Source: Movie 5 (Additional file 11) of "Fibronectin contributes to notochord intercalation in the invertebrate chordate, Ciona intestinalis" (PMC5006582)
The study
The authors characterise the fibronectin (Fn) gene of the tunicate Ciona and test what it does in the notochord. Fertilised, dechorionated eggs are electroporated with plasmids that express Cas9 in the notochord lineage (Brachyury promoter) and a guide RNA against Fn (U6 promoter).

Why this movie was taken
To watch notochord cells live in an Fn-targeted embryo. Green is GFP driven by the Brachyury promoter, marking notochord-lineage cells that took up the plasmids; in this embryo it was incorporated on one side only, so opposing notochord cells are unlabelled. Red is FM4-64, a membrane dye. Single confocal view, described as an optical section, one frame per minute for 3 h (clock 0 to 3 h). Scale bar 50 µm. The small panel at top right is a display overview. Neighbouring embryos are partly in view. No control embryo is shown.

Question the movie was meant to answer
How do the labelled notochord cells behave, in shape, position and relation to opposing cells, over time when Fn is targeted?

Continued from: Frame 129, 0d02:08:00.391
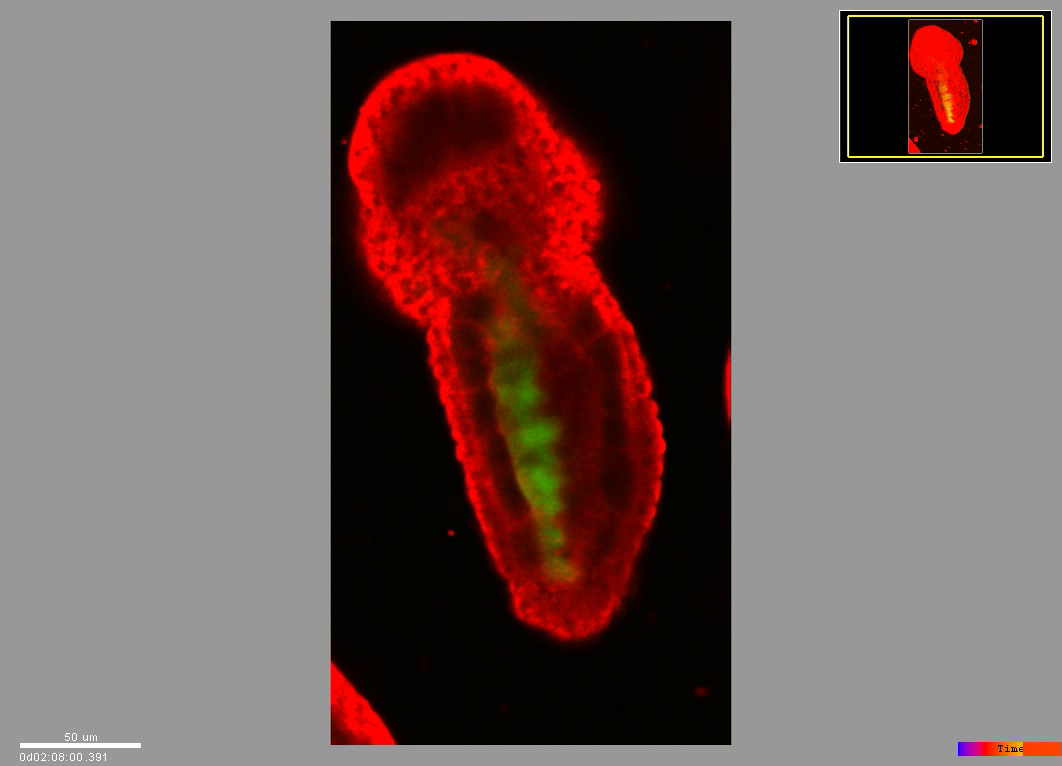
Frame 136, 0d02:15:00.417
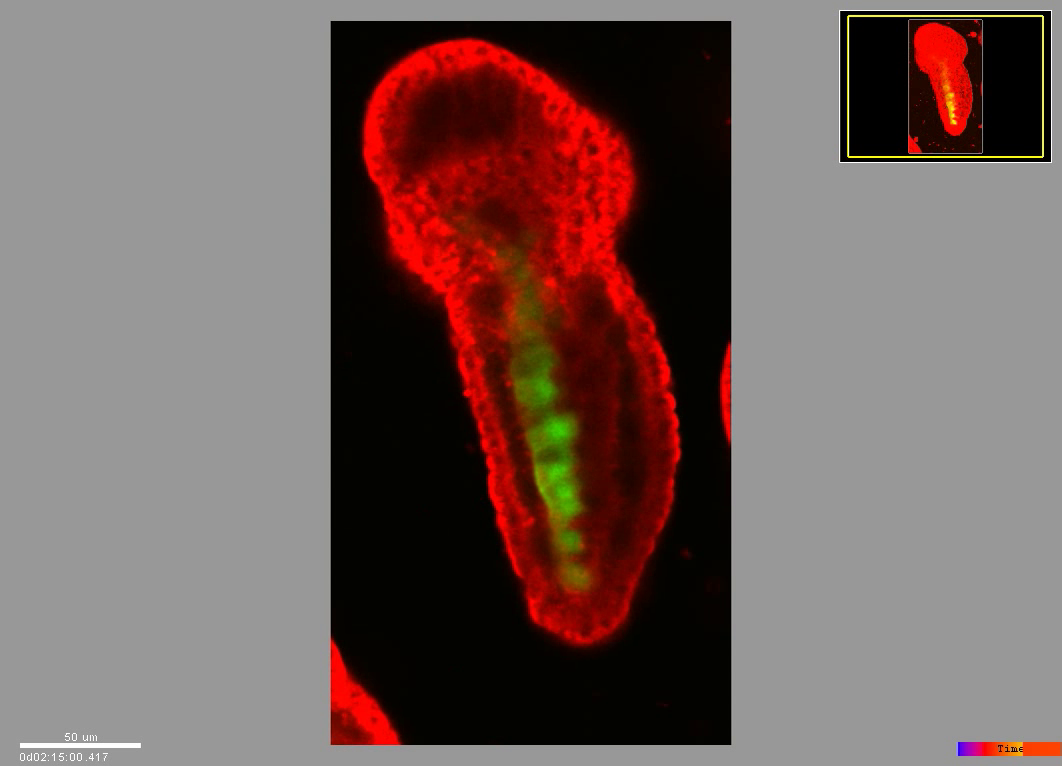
The labelled notochord cells now read as separate bodies spreading along the tail, still mostly one cell wide and still on their own side. The two rearmost stand apart as rounded cells near the middle of the narrow tail tip, and the last one's midline-facing foot has become less distinct. Further forward, the most prominent lobe reaches only about the tail's midline. An unlabelled strip, presumably the opposing notochord cells, still separates it from the far muscle, so partial wedging remains likelier than a completed single file.

The embryo grows from about 247 to 255 µm and the tail narrows by a few micrometres, while the spacing from the mid-block cell to the rearmost rises from about 57 to 61 µm. A dim, cell-sized gap lies just behind the mid-block cell, as a weakly labelled or unlabelled cell wedged there would produce. Continued spreading without visible new crossing suggests slow wedging, stretching by the tail, or both.

GFP recovers by about a third over the whole interval, and the trunk epidermis looks different, so detection and depth both probably change. The GFP-only movie of this embryo also shows the rearmost cell coming apart from the one ahead while thin processes still point to the midline, so the separation is real and not only sharper focus. An Fn effect remains unproven without a control.

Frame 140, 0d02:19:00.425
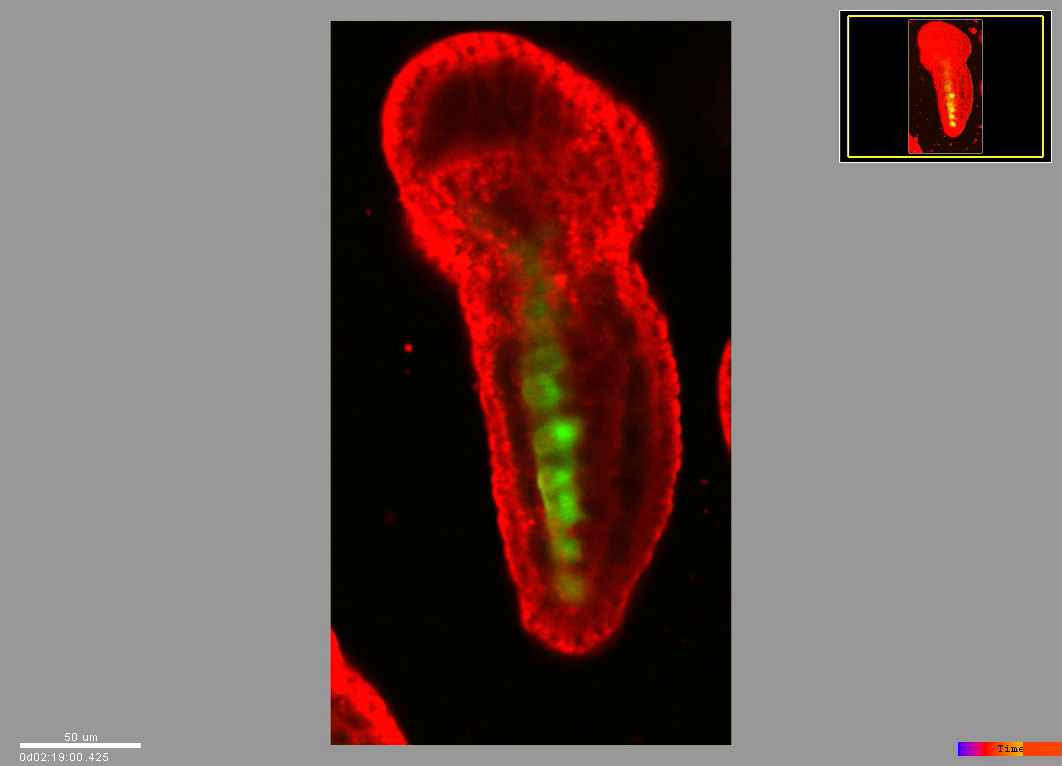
The labelled notochord cells spread slightly further along the tail while staying on one side, with no visible new crossing. The embryo grows from about 256 to 261 µm and turns a few degrees, mostly as a whole. The spacing from the prominent mid-block cell to the rearmost rises from about 61 to 65 µm, close to what tail growth plus slight wedging could give.

The individual cell bodies remain separate, and the rounded cells toward the trunk gain clearer outlines. This persistence suggests real cells, even if sharper focus still contributes. The most prominent mid-block lobe stays brighter at its midline end than near the adjacent muscle, perhaps because two cells overlap there or one is tilted through the section. It still ends near the midline, with an unlabelled strip beyond it, so opposing cells have probably not fully interleaved. In the deeper GFP-only view, thin midline-directed processes persist on the rear cells, so protrusive activity has not stopped. Smooth contact with the nearer muscle persists. Spreading without crossing is consistent with slow intercalation, but four minutes cannot separate that from stretching, or link either to Fn loss.

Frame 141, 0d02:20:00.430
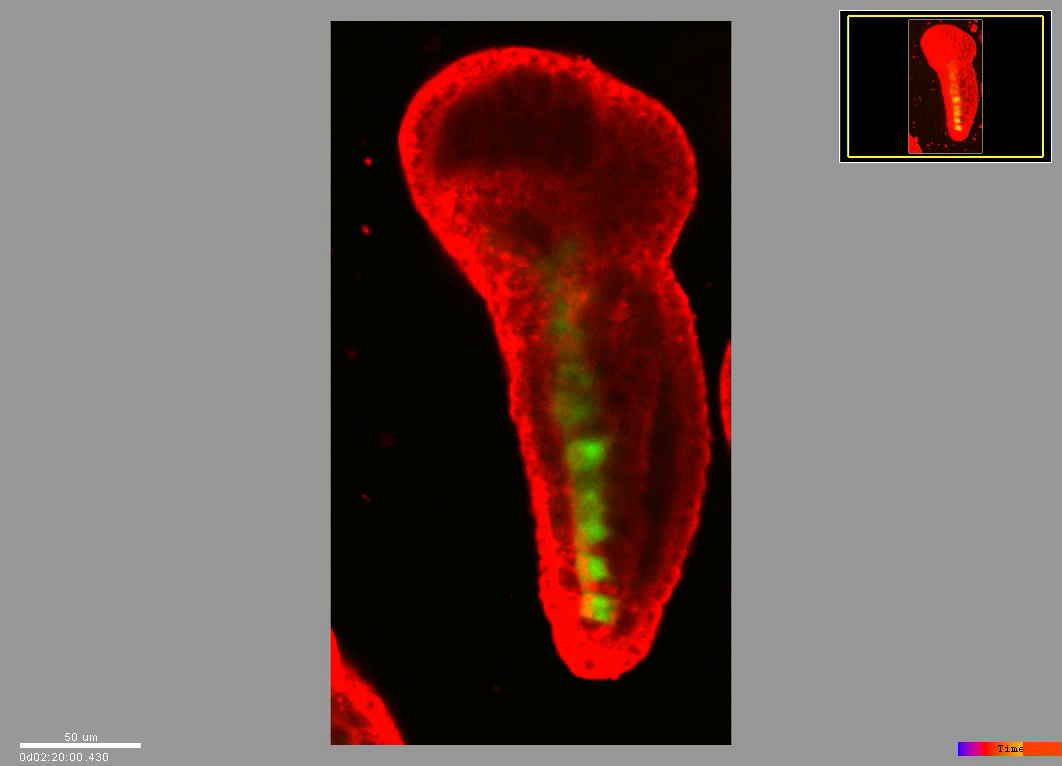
The labelled notochord cells did not measurably rearrange in this minute, but the embryo itself moved. It shifts by roughly 13 µm while neighbouring embryos stay in place, and its trunk outline broadens toward the side opposite the column, so the body has probably rolled or tilted. The column is carried along with its cells in order, and the spacing from the prominent mid-block cell to the rearmost stays near 65 µm. No labelled cell newly crosses: an unlabelled strip still lies between the column and the far muscle row.

The movement brings different tissue into the section, because the trunk's surface epidermal mosaic gives way to a smoother interior. This probably explains why GFP doubles in the rearmost cell and fades in the rounded cells toward the trunk. In this new section, the rear cells look like separate, squarer blocks, so their stacking holds up in more than one view. The mid-block cell now looks more like one continuous body, which slightly favours a single tilted cell over two overlapping ones. Because the body has turned, the column's offset in this view may mix left–right with dorsal–ventral position. None of this bears on Fn.

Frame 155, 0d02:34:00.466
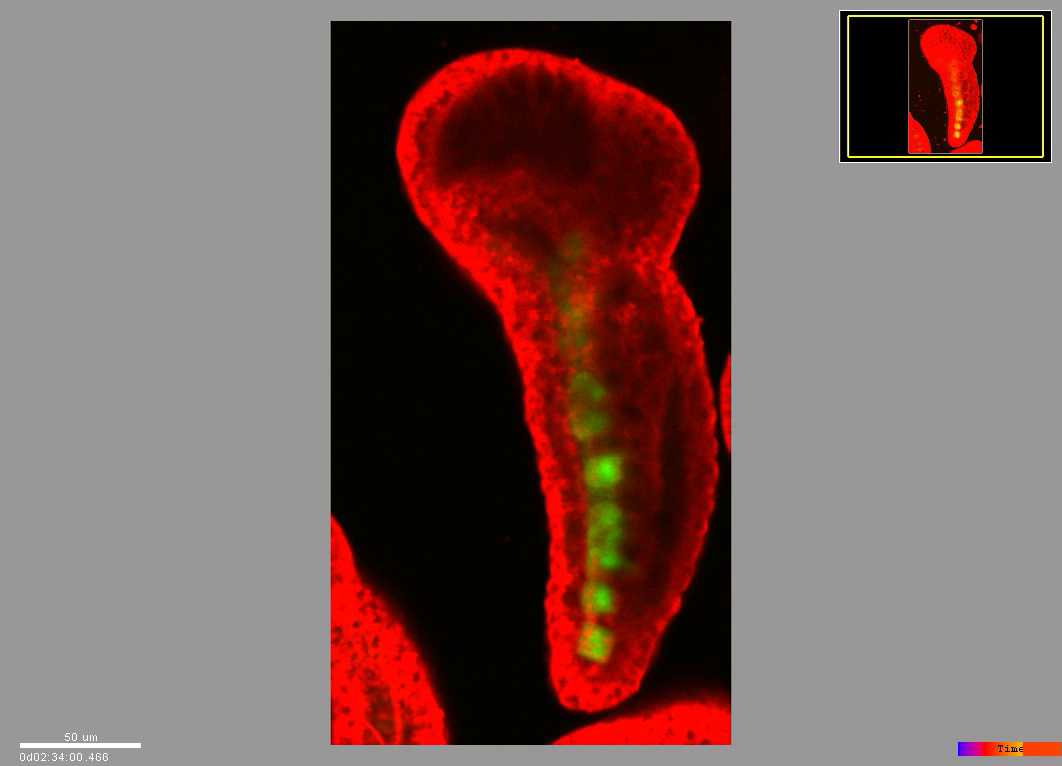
The labelled notochord cells are now being spaced out along the tail, and at the rear they may be partly interleaved with unlabelled partners. From the prominent mid-block cell to the rearmost cell, the spacing grows gradually from about 64 to 72 µm with the order unchanged, while the embryo lengthens from roughly 261 to 274 µm. Widening gaps suggest tail stretching, partners wedging between the labelled cells, or both.

The two rearmost cells stay squarish and sit near the centre of the narrowing tail tip. Unlabelled cells could fill the gaps there, so the earlier picture of a purely one-sided column may be too strict. Further forward, cells remain offset toward their own side. One keeps a pointed midline-facing corner that lengthens slightly, probably a wedging end, but an unlabelled strip still lies beyond it.

The tail also curves slightly toward the labelled side. Uneven elongation could produce this, as could normal flexion or crowding by neighbouring embryos, so it does not demonstrate an Fn effect.

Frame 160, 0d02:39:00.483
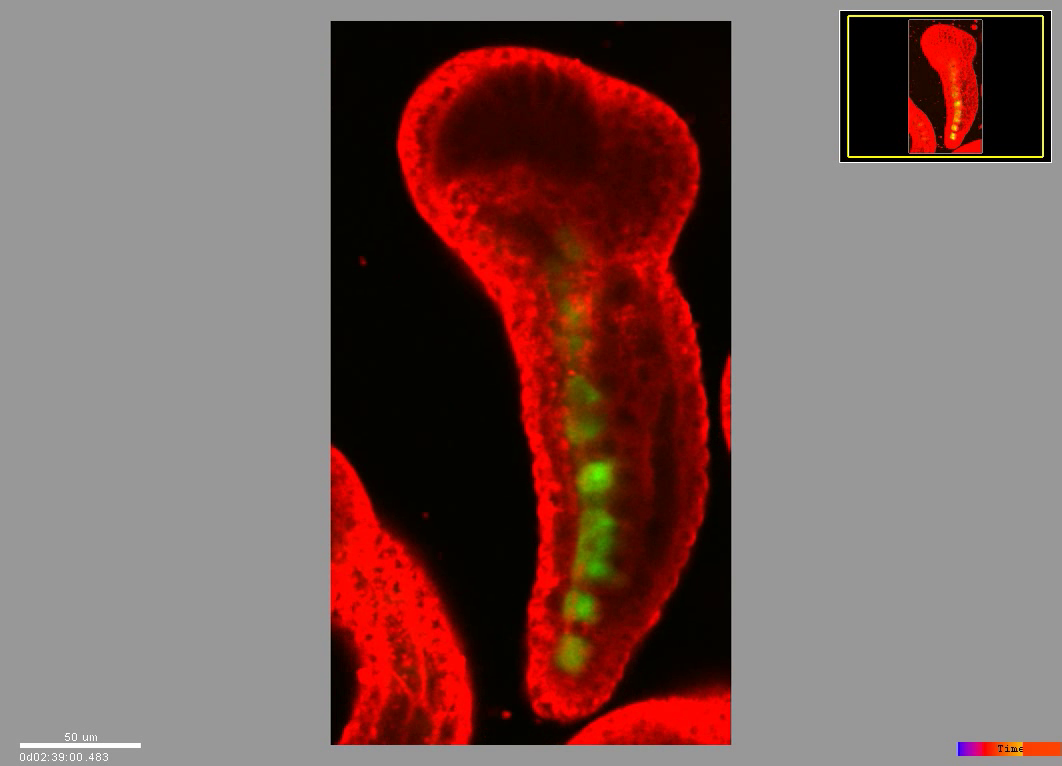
The tail keeps lengthening and bends further toward the labelled side, and the notochord column follows this curve without a visible change in cell order. The embryo gains only a few micrometres in five minutes, but its tail tip swings about 10 µm while the trunk barely moves, so this is real bending at the tail and not whole-embryo drift. A neighbouring embryo touching the tip could deflect it, as could unequal elongation of the two sides. Neither explanation points specifically to Fn.

The spacing from the prominent mid-block cell to the rearmost cell rises slightly, from about 72 to 74 µm, consistent with continued stretching. The two rearmost cells are coming apart. A GFP strand that bridged them beside the nearer muscle loses about half its signal, and FM4-64-stained material sits in the gap, as wedged partners would produce. The strand also fades in a GFP-only movie of this embryo that spans more depth and where the cells themselves stay bright, so this is probably real loss of contact. Further forward, the pointed cell end makes no new advance. The rearmost cell dims and softens in this section, probably through a depth change.

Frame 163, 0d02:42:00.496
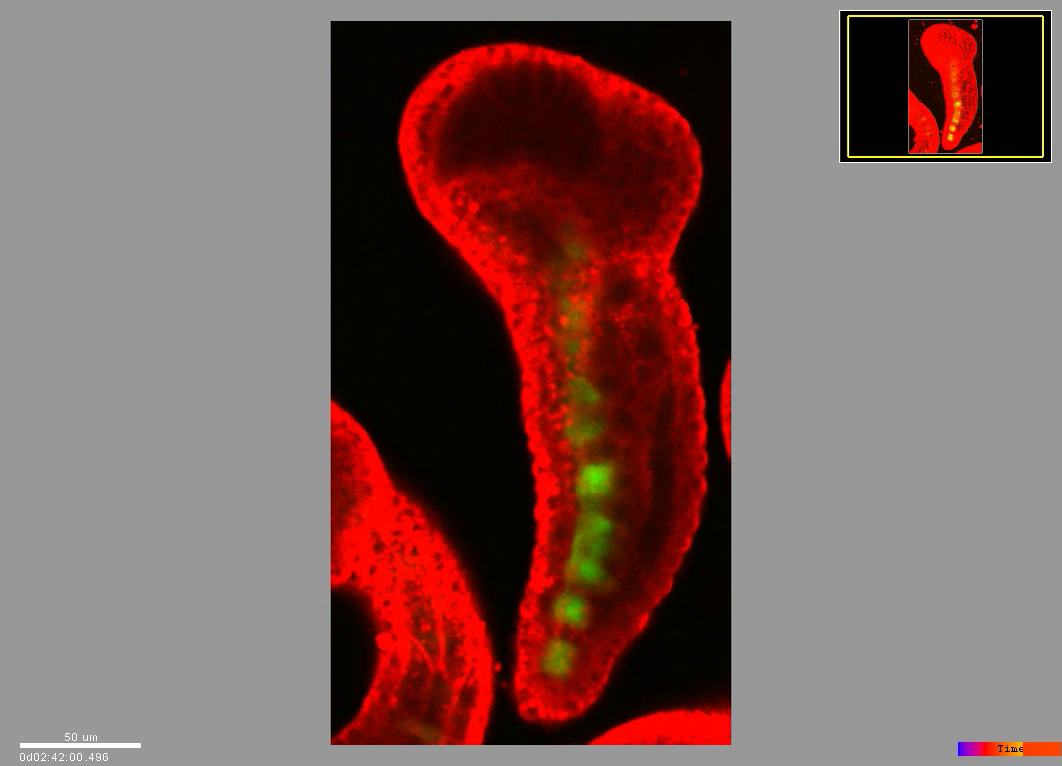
The tail keeps bending toward the labelled side, and the labelled notochord cells follow it without new crossing. The rear labelled cell swings about 5 µm over three minutes, while the trunk and mid-block cell barely move. The neighbour beyond the tail tip withdraws about 6 µm and a gap opens. The neighbour on the bending side comes closer, from about 24 to 8 µm, but does not yet touch. Bending continues with neither in contact, which weakens my earlier suggestion that contact deflects the tip, and makes forces within the tail more likely. In normal Ciona, actomyosin concentrated on the notochord's ventral side bends the tail ventrally during intercalation (PMC7661463). Which side is ventral is not established here, so the bend is not evidence of an Fn effect.

The cells keep their order, and spacing from the mid-block cell to the rearmost changes by no more than a few micrometres. The two rearmost remain separate, squarish bodies with an unlabelled, FM4-64-stained gap between them, compatible with interposed partners. The pair ahead stays joined by GFP, with its midline-facing corner making no clear advance, so interleaving still looks uneven along the tail.

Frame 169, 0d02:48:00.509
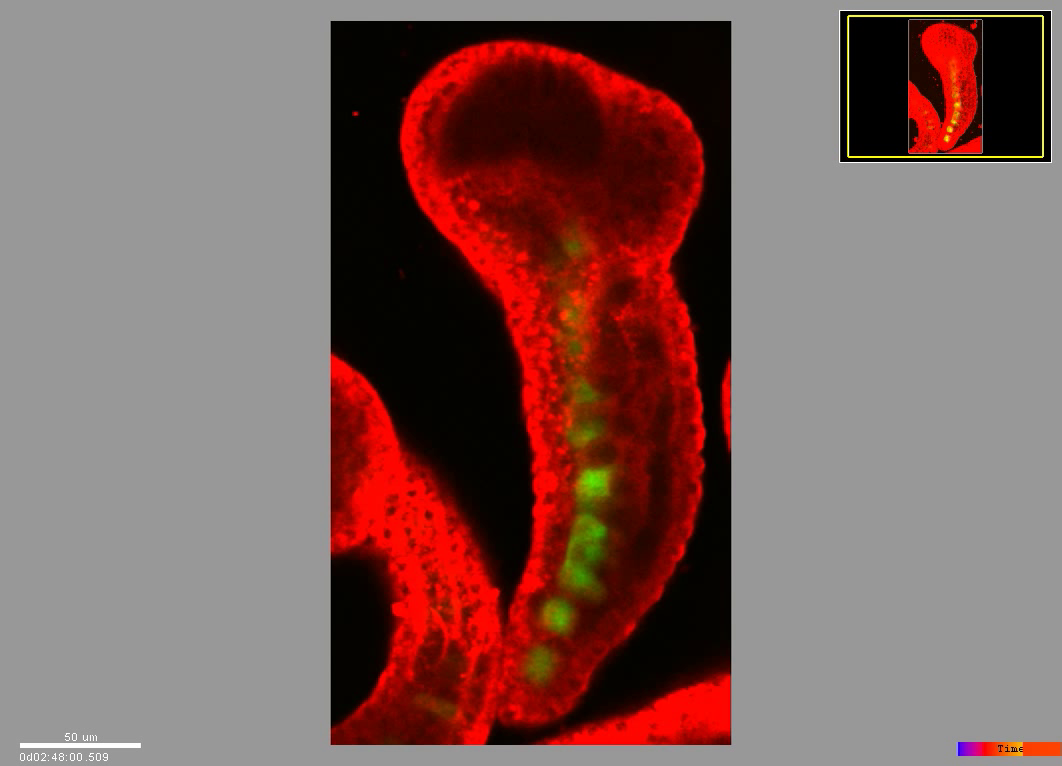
The tail goes on bending toward the labelled side, and opposing notochord cells can now be partly made out between the labelled ones. Just trunkward of the brightest labelled cell, FM4-64 increasingly outlines a rounded, GFP-negative cell in the midline-side gap. The two labelled cells ahead of it look like wedges with their narrow ends toward the midline. This is the best evidence so far for interdigitation with unlabelled partners, although a slight depth change probably helps reveal it.

Crossing still looks incomplete. The pair behind the brightest cell stays joined by GFP along the nearer muscle, with no clear new advance of its midline-facing corner. The signal between its two cells has weakened slightly, though, so they may be starting to part. The two rearmost cells remain separate.

The rearmost cell swings about 8 µm over six minutes and the brightest cell only about 2 µm, so bending is concentrated in the rear tail. The approaching neighbour on the bending side touches the tail by about 2:44, yet the tip keeps turning toward it, so that contact does not cause or stop the bend. Another embryo approaches from the opposite side from about 2:45 and could add a push.

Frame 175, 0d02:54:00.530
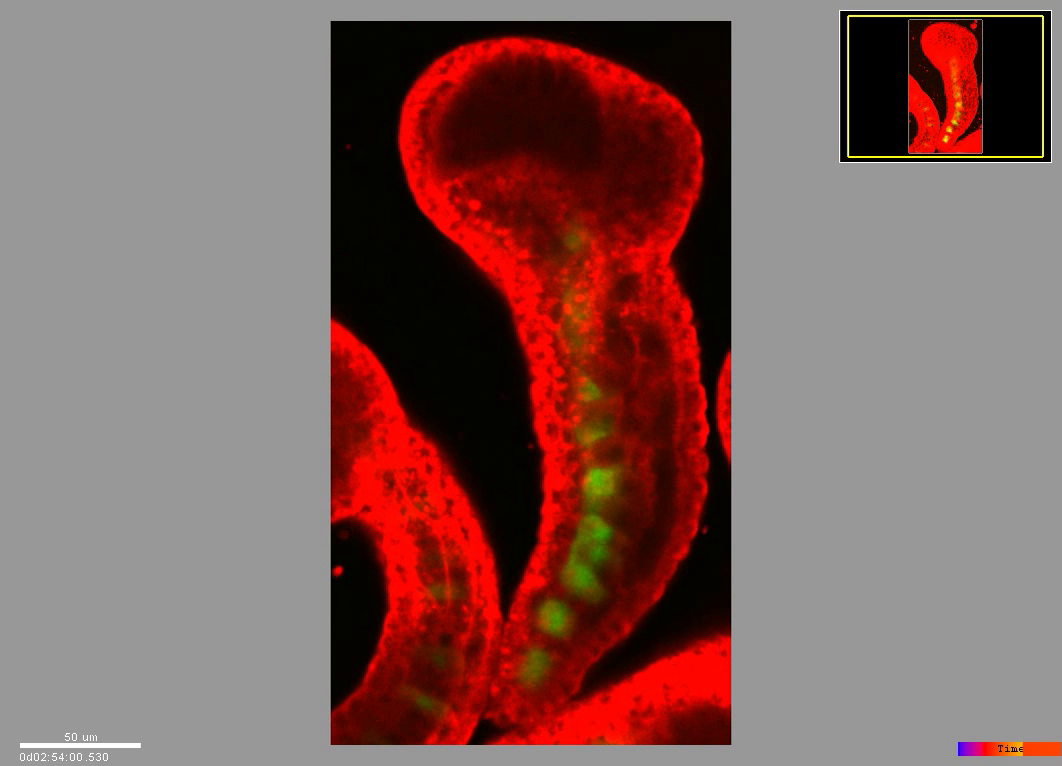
The tail now bows more along its middle while its tip keeps turning, and the labelled notochord cells follow this curve without new crossing. Over six minutes the brightest cell and the two wedge-shaped cells ahead of it shift about 2 to 4 µm toward the far muscle, whereas the rearmost cell moves 2 to 3 µm the other way. This updates the earlier picture of bending concentrated in the rear tail. An embryo beside the tip advances by roughly 15 µm and presses in as the other neighbour stays close, so crowding probably now adds to the tail's own bending.

The rounded, GFP-negative cell just trunkward of the brightest cell persists, which supports a real interposed partner over a passing focal effect. Spacing from the brightest to the rearmost cell rises by only about 2 µm, near measurement error. The pair behind the brightest cell remains joined, its midline-facing corner no further across, so intercalation still looks uneven. Its cause remains open without a control.

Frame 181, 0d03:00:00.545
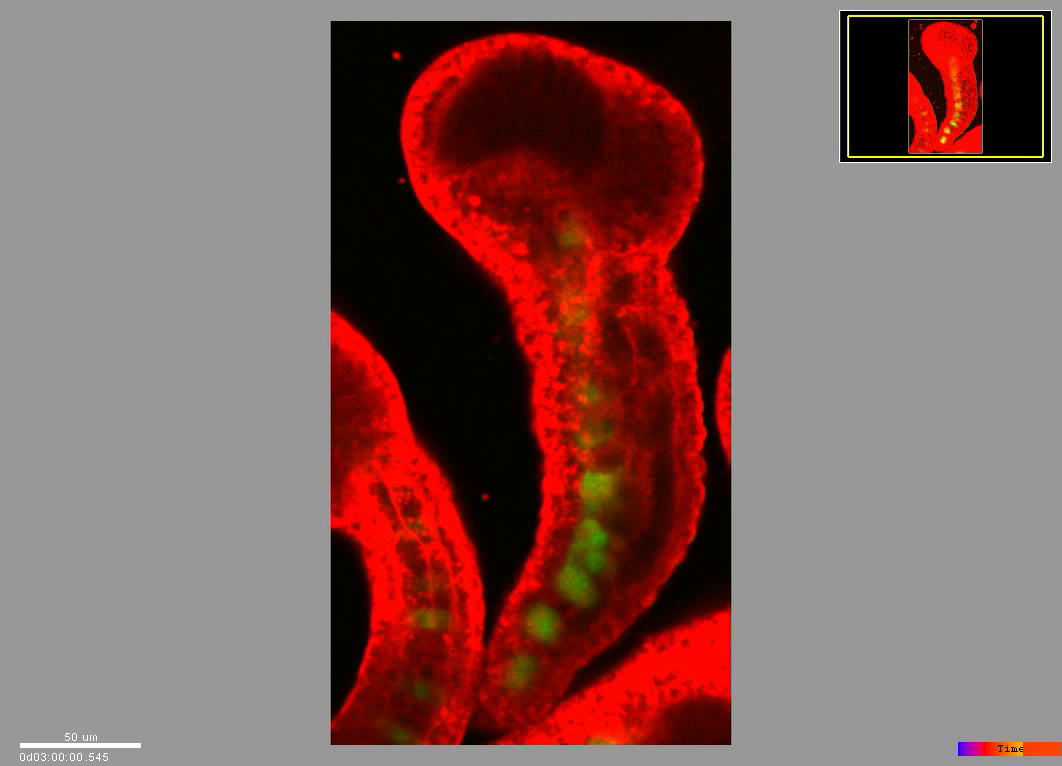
The tail bends further at its rear, and the movie ends with the labelled notochord cells only partly interleaved. Over six minutes the two rearmost cells swing about 6 µm toward the labelled side while the brightest cell moves only 2 to 3 µm. The neighbour on that side withdraws as the one opposite advances about 10 µm, so crowding and the tail's own bending probably both contribute. Spacing from the brightest to the rearmost cell rises by no more than 2 µm.

The GFP-negative cell just trunkward of the brightest cell persists. The pair behind it becomes more lobed and stays joined, but its centres now lie about 20 µm apart, against about 17 µm at 2:34, so these cells are slowly separating with no clear crossing. The gap between the pair and the cell behind it has almost lost its GFP. The wedges farther forward dim, probably through depth.

In the withdrawing neighbour, several GFP-labelled cells are flat bars, the best resolved about 8 µm thick and 15 µm wide, spanning most of its notochord. That is the disc shape expected after intercalation, and flatter than the blocky cells here. That embryo's genotype and stage are unknown, so it is no control. Over three hours this embryo shows incomplete, uneven intercalation during tail elongation, consistent with an Fn requirement but not proof of one.

